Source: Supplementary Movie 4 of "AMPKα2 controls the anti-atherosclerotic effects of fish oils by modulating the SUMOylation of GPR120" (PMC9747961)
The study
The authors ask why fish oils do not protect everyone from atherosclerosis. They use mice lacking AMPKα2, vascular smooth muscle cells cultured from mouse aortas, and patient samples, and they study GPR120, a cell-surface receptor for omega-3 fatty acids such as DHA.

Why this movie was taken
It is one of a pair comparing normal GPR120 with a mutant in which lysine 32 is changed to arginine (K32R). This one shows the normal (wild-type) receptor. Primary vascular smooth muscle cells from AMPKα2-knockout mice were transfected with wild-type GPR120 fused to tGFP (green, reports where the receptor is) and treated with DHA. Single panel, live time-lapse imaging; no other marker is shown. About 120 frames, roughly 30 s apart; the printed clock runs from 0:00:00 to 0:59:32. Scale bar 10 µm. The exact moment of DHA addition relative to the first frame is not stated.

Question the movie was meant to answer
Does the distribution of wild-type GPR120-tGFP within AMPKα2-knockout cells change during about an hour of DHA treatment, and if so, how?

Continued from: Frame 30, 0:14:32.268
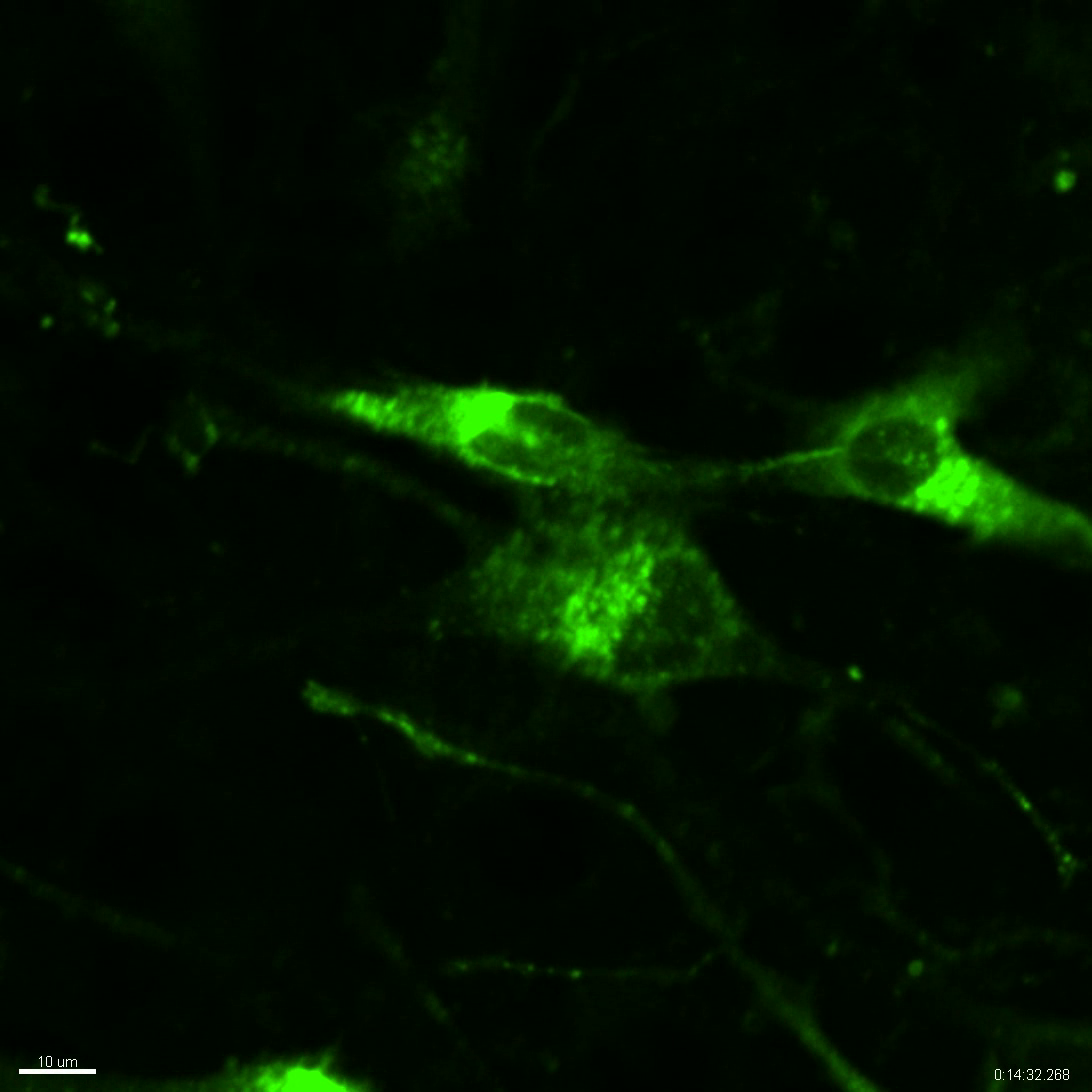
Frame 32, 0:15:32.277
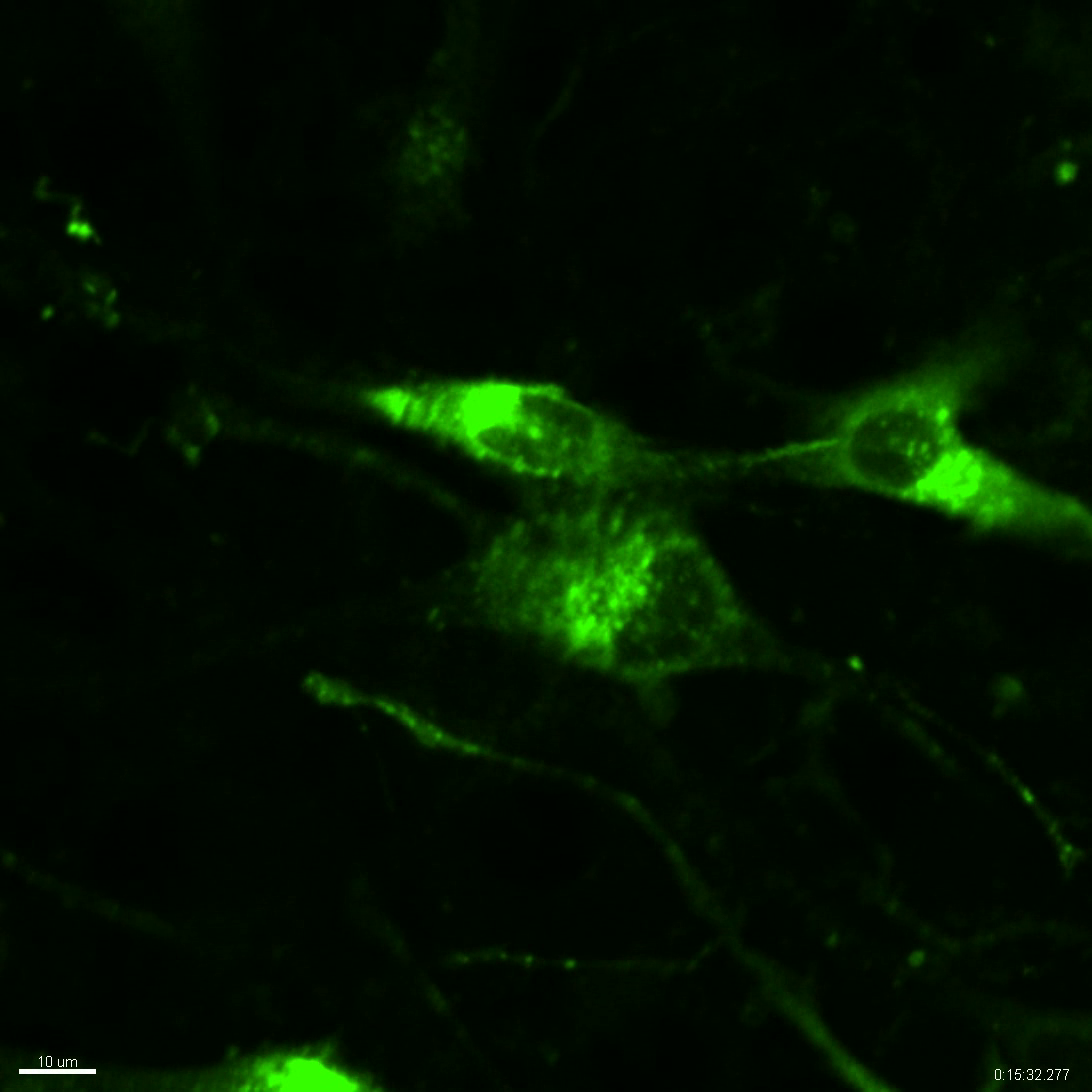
The elongated cell keeps reeling in its tail at the same pace. The receptor-rich end advances another 4 µm or so in a minute, while the nucleus and juxtanuclear patch shift by about 1 µm or less relative to the neighbours, so most of this is still shortening behind the nucleus. The tail end gathers GPR120-tGFP into a blunt, dense wedge. The crosswise bands between it and the patch persist through the field's shifts, which favours real structure, probably membrane and vesicles packed together as actomyosin shortens the process. The spike above the patch, by contrast, has gone and was probably transient motion.

Receptor spots persist over the nuclei of the elongated and right-hand cells, and those over the right-hand nucleus are slightly brighter. They gather on the side facing the receptor store, as vesicles lying above or below the nucleus would; a small focus change could also sharpen them. The central cell keeps its juxtanuclear puncta without spread toward the edge, and no surface rim forms, so in this minute receptor is moved mainly by the contracting cell's change of shape.

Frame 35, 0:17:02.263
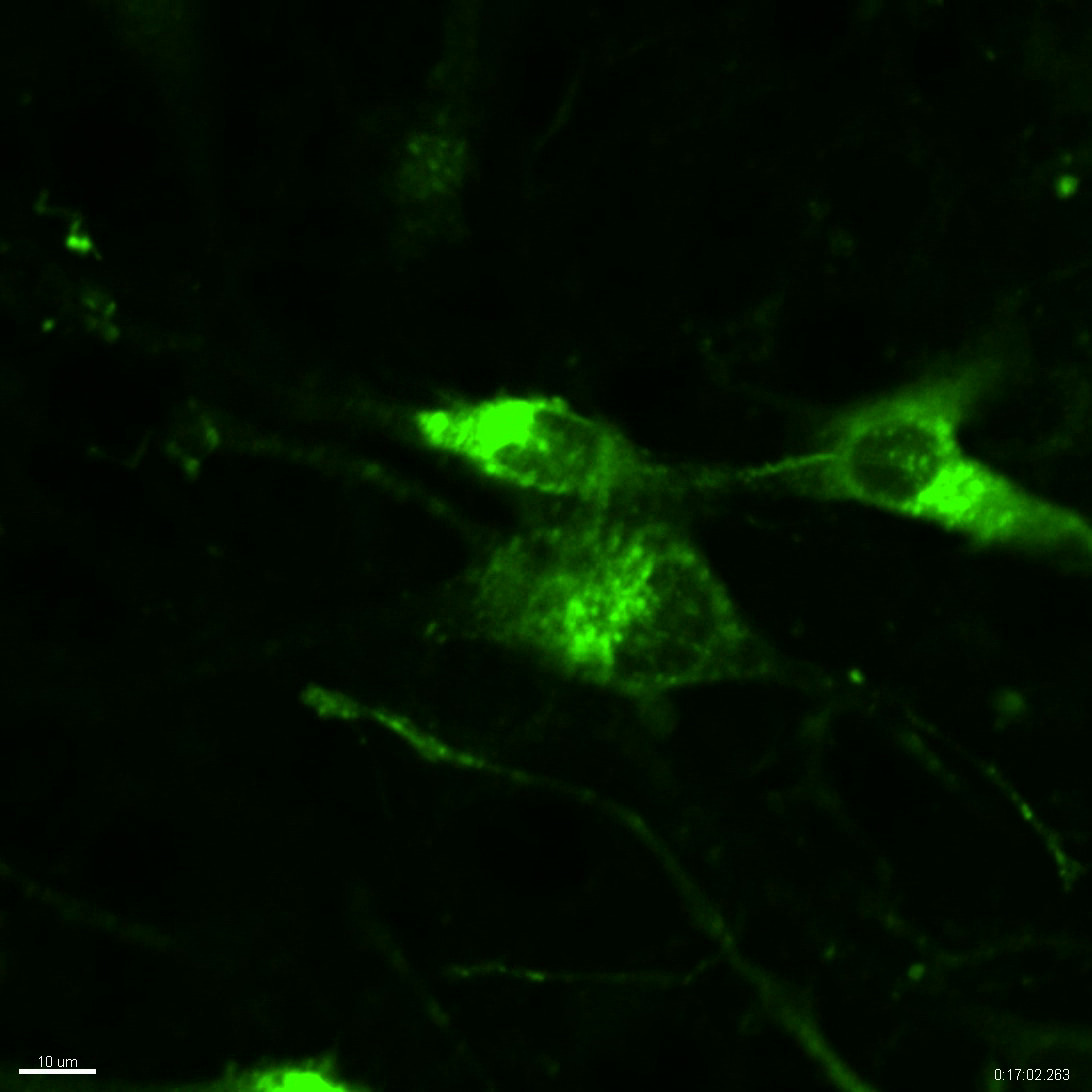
The elongated cell's tail is running out of length, and the cell body now begins to share the movement. The receptor-rich end advances about 6 to 6.5 µm in 90 s, the same pace as in the last minute and steadily rather than in a jump. The juxtanuclear patch moves roughly 2 µm the same way and the nucleus about 1 µm. The rest is shortening between tail and patch, where the banded cytoplasm is squeezed into a short, dense neck behind a rounded knob. Probably actomyosin contraction is now pushing compacted cytoplasm against the perinuclear region, so GPR120-tGFP from the tail is merging with its store by bulk transport rather than by receptor sorting.

A faint receptor-bearing strand from the front of this cell's nucleus toward the central cell is clearer, perhaps a membrane fold or an overlapping cell edge. The central cell's puncta and the right-hand cell's store stay juxtanuclear, without a surface rim, so neither neighbour adds to its earlier inward consolidation here.

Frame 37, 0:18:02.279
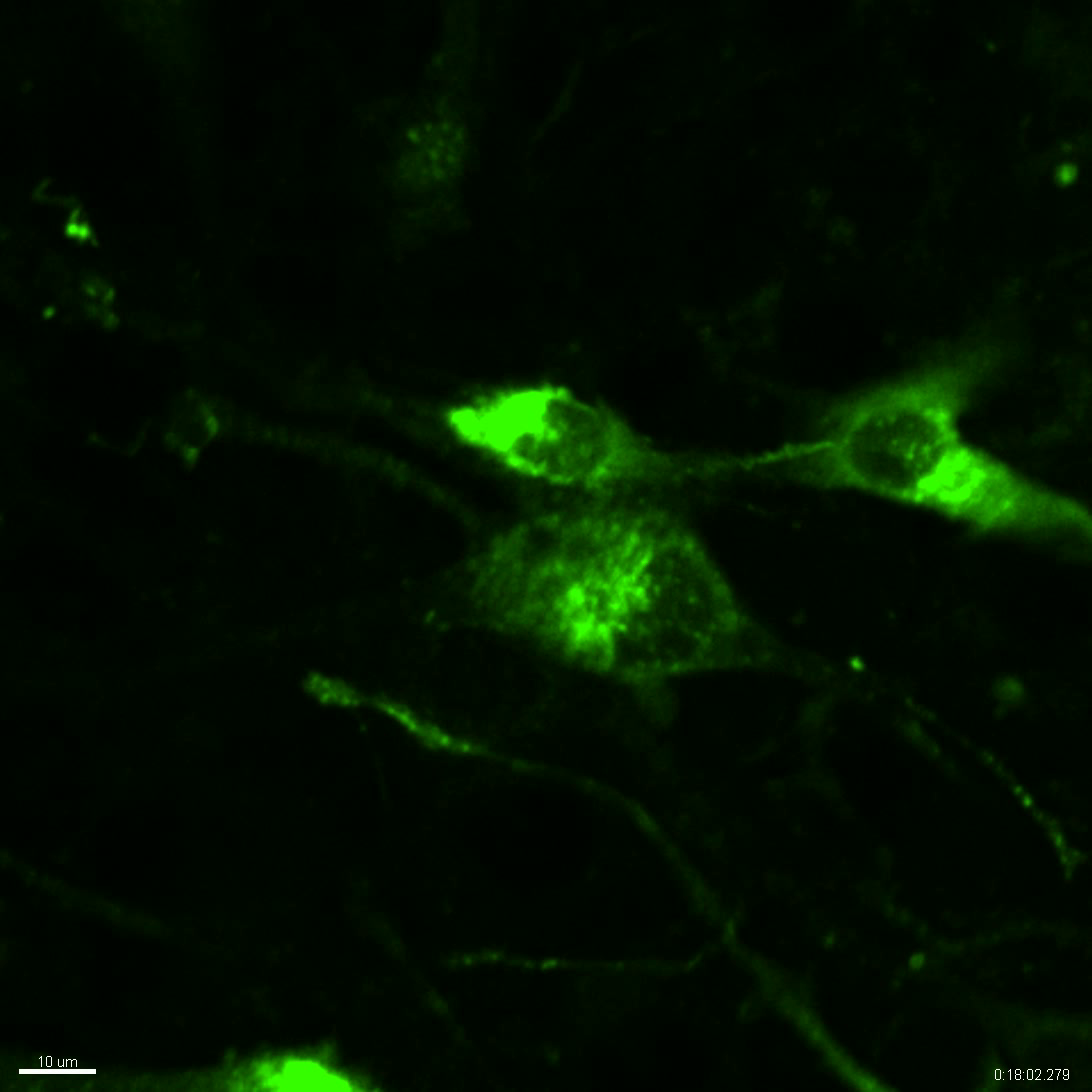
The elongated cell has packed almost all of its tail against the nucleus. The receptor-rich end advances about 2 µm in each half minute, steadily as before, while the nucleus moves forward only about 1 µm. The dense neck and knob have closed up into the juxtanuclear patch, leaving one blunt, receptor-filled cone. This supports bulk transport by actomyosin shortening, as the tail's GPR120-tGFP arrives with its cytoplasm. The signal is now saturated there, so mixing between tail membranes and the original store cannot be judged. The nucleus looks slightly rounder, perhaps as the stretched cell loses tension along its axis.

The strand from this cell's front toward the central cell fades over the minute, leaving a stub beside the nucleus, probably a fold or contact relaxing as the body shifts, or slipping out of focus. The other two cells keep their juxtanuclear stores and gain no surface rim, so receptor relocation remains confined to the contracting cell.

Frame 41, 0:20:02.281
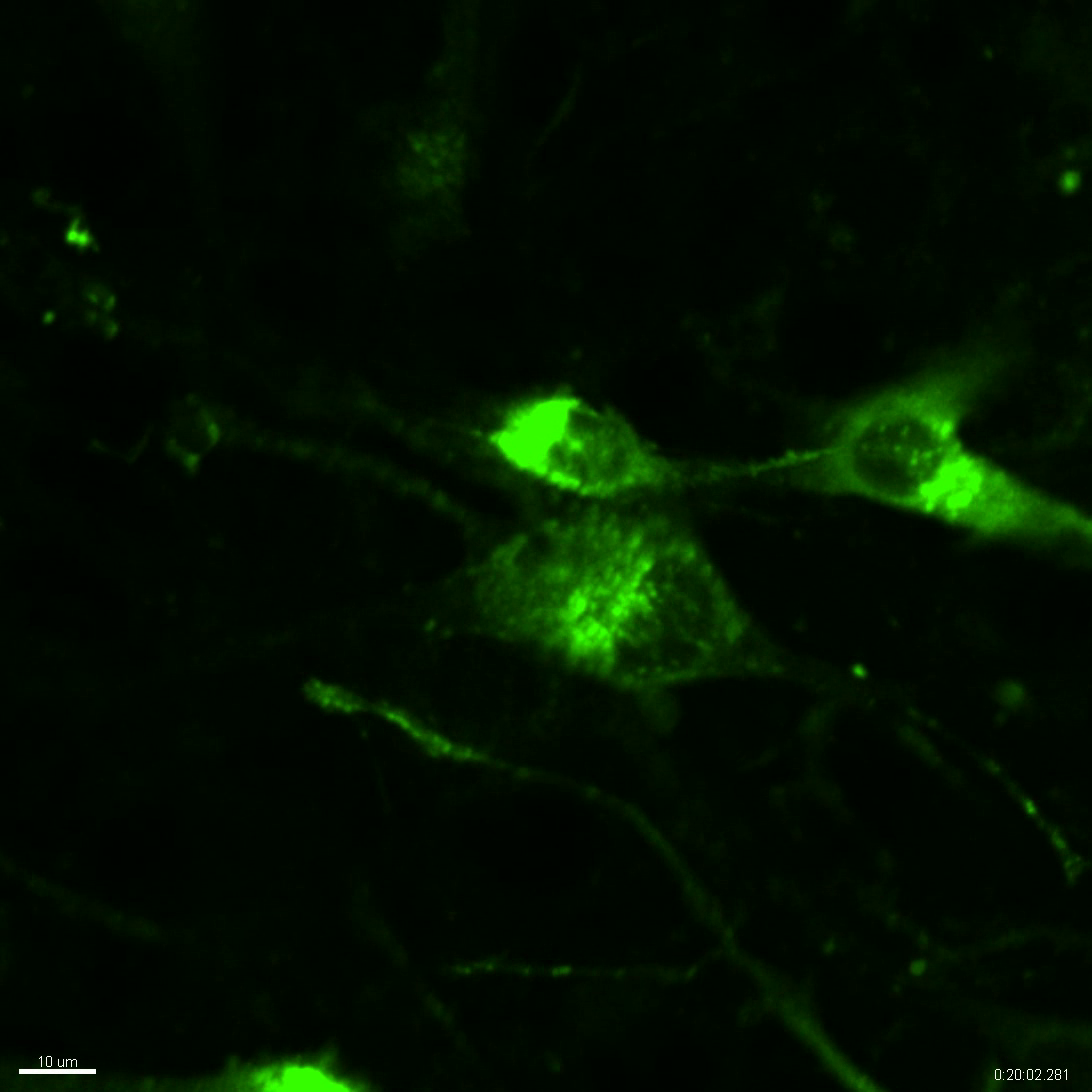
The elongated cell is moving from tail withdrawal to translocation of its whole body. Relative to the neighbours, its receptor-rich rear advances about 5 to 6 µm in two minutes, slower than before, while the nucleus now covers roughly half that distance. The cell is still shortening, but with little tail left, rear contraction probably pushes the nucleus forward along the thin process reaching toward the right-hand cell. Traction from that process could pull as well.

The tail's GPR120-tGFP has been packed from a cone into a blunt cap against the nucleus, with a fine strand trailing behind, probably a retraction fibre. A receptor-bearing lobe now overlaps the cap's side of the nucleus, perhaps store membranes pressed over or into it. The saturated cap still hides any sorting within it. The central cell's puncta and the right-hand cell's store stay juxtanuclear without surface rims, so contraction, not a shared DHA response, still accounts for the visible receptor movement.

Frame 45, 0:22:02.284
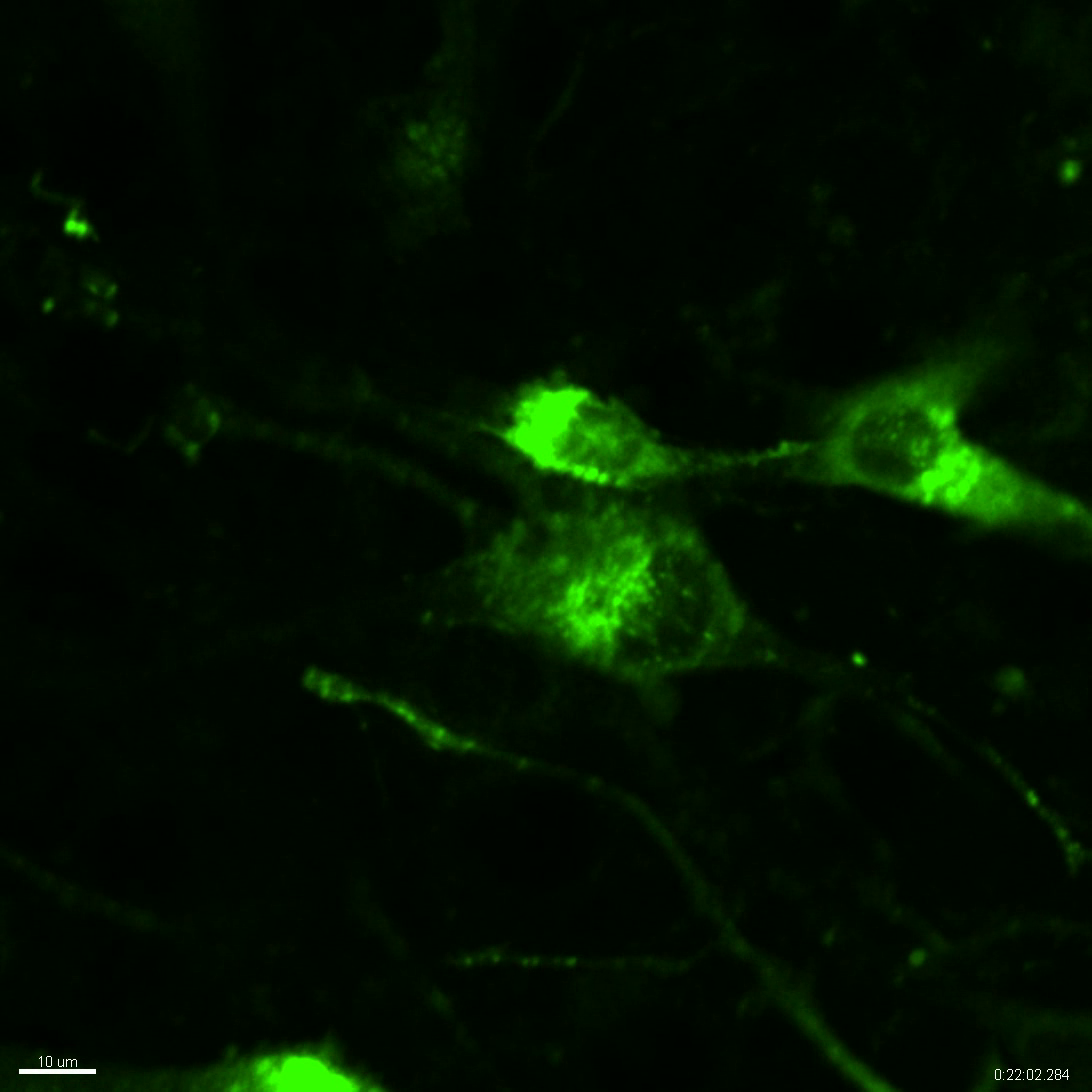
The elongated cell is slowing almost to a halt and its surface is crumpling. Relative to the neighbours, its receptor-packed rear advances only about 1 to 2 µm in two minutes, against 5 to 6 µm in the previous two, and the nucleus moves about 1 µm or less. The tail is used up, so further contraction probably meets resistance from the nucleus and the remaining adhesions. The thin process toward the right-hand cell hardly shifts, but its stretch nearest that cell starts to dim, so that attachment may be weakening.

The cap's smooth edge becomes ragged with short projections, probably surplus membrane folding or forming small blebs. The dotted line of GPR120-tGFP that already marked the nuclear margin beside the central cell brightens into a row of beads. Its earlier presence favours perinuclear vesicles or ER, crowded as the cell shortens, over new surface folds. Receptor haze also veils the nucleus, as expected if the cell is rounding up. The beads are local and discontinuous, so they do not establish surface delivery. The central and right-hand cells keep juxtanuclear stores without rims, while a single receptor punctum enters view far out in the right-hand cell's arm.

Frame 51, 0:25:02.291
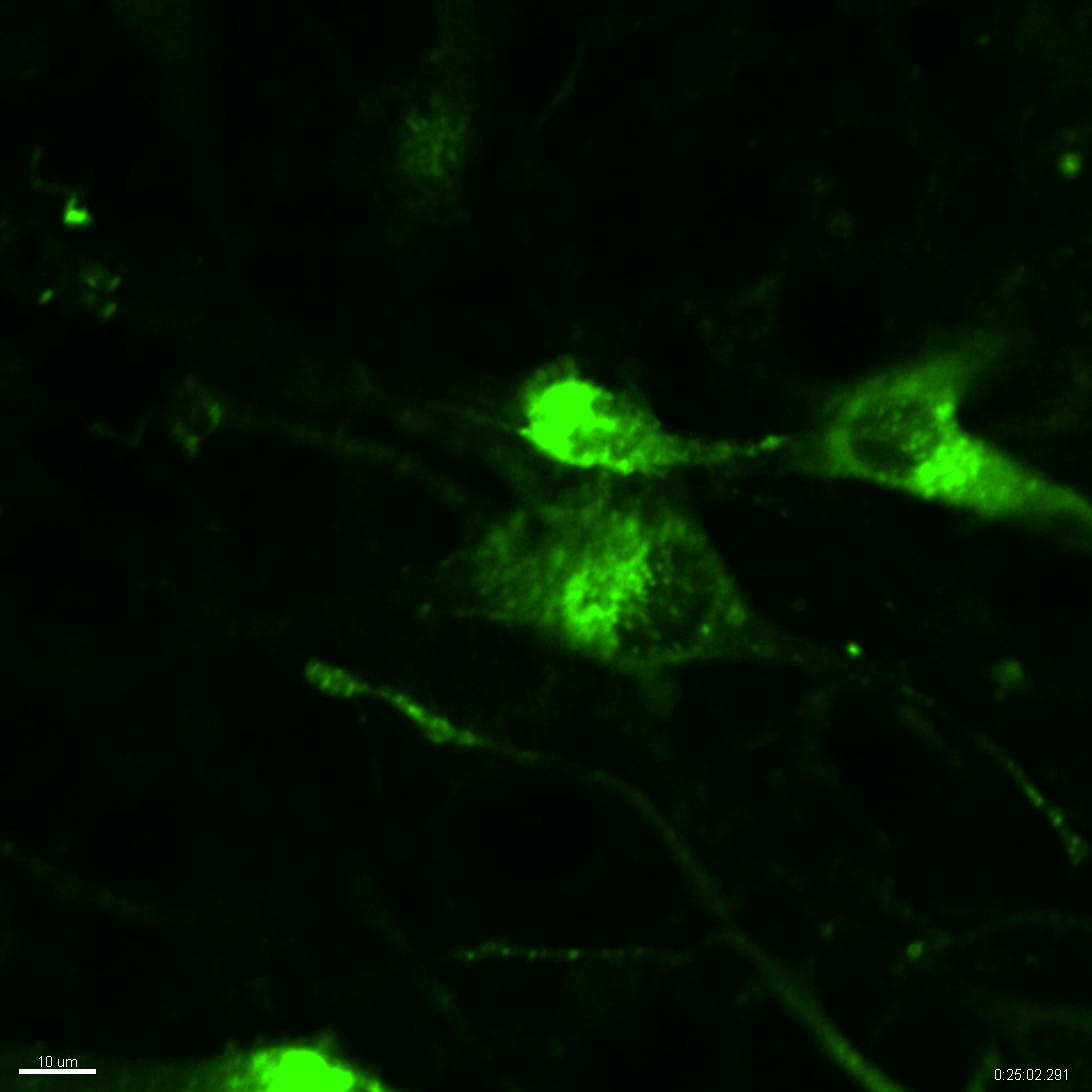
The elongated cell is now contracting from both ends and rounding up. Relative to its neighbours, the receptor-packed rear advances about 2 µm in three minutes, while the brightest bead near the end of its front process draws back a similar distance toward the nucleus, mostly after 23.5 minutes. The stretch of process beyond it dims, leaving a gap beside the right-hand cell. The front attachment is probably giving way, which argues against its pulling the body forward. GPR120-tGFP spreads from the cap as lobes over the nucleus, whose dark outline is nearly lost, probably as cytoplasm thickens over it. The ragged margin swells into rounded lobes, consistent with blebbing under high cortical tension. Cell stress or light damage could drive this as readily as DHA, because both neighbours keep their shapes.

The right-hand cell shows directed receptor traffic. Its lone punctum runs about 8 µm inward along the arm in two minutes, its fastest step covering more than 3 µm in 30 s, and slows beside the juxtanuclear store. Probably this is an endosome carried toward the nucleus by dynein on microtubules; slow diffusion would not move so straight.

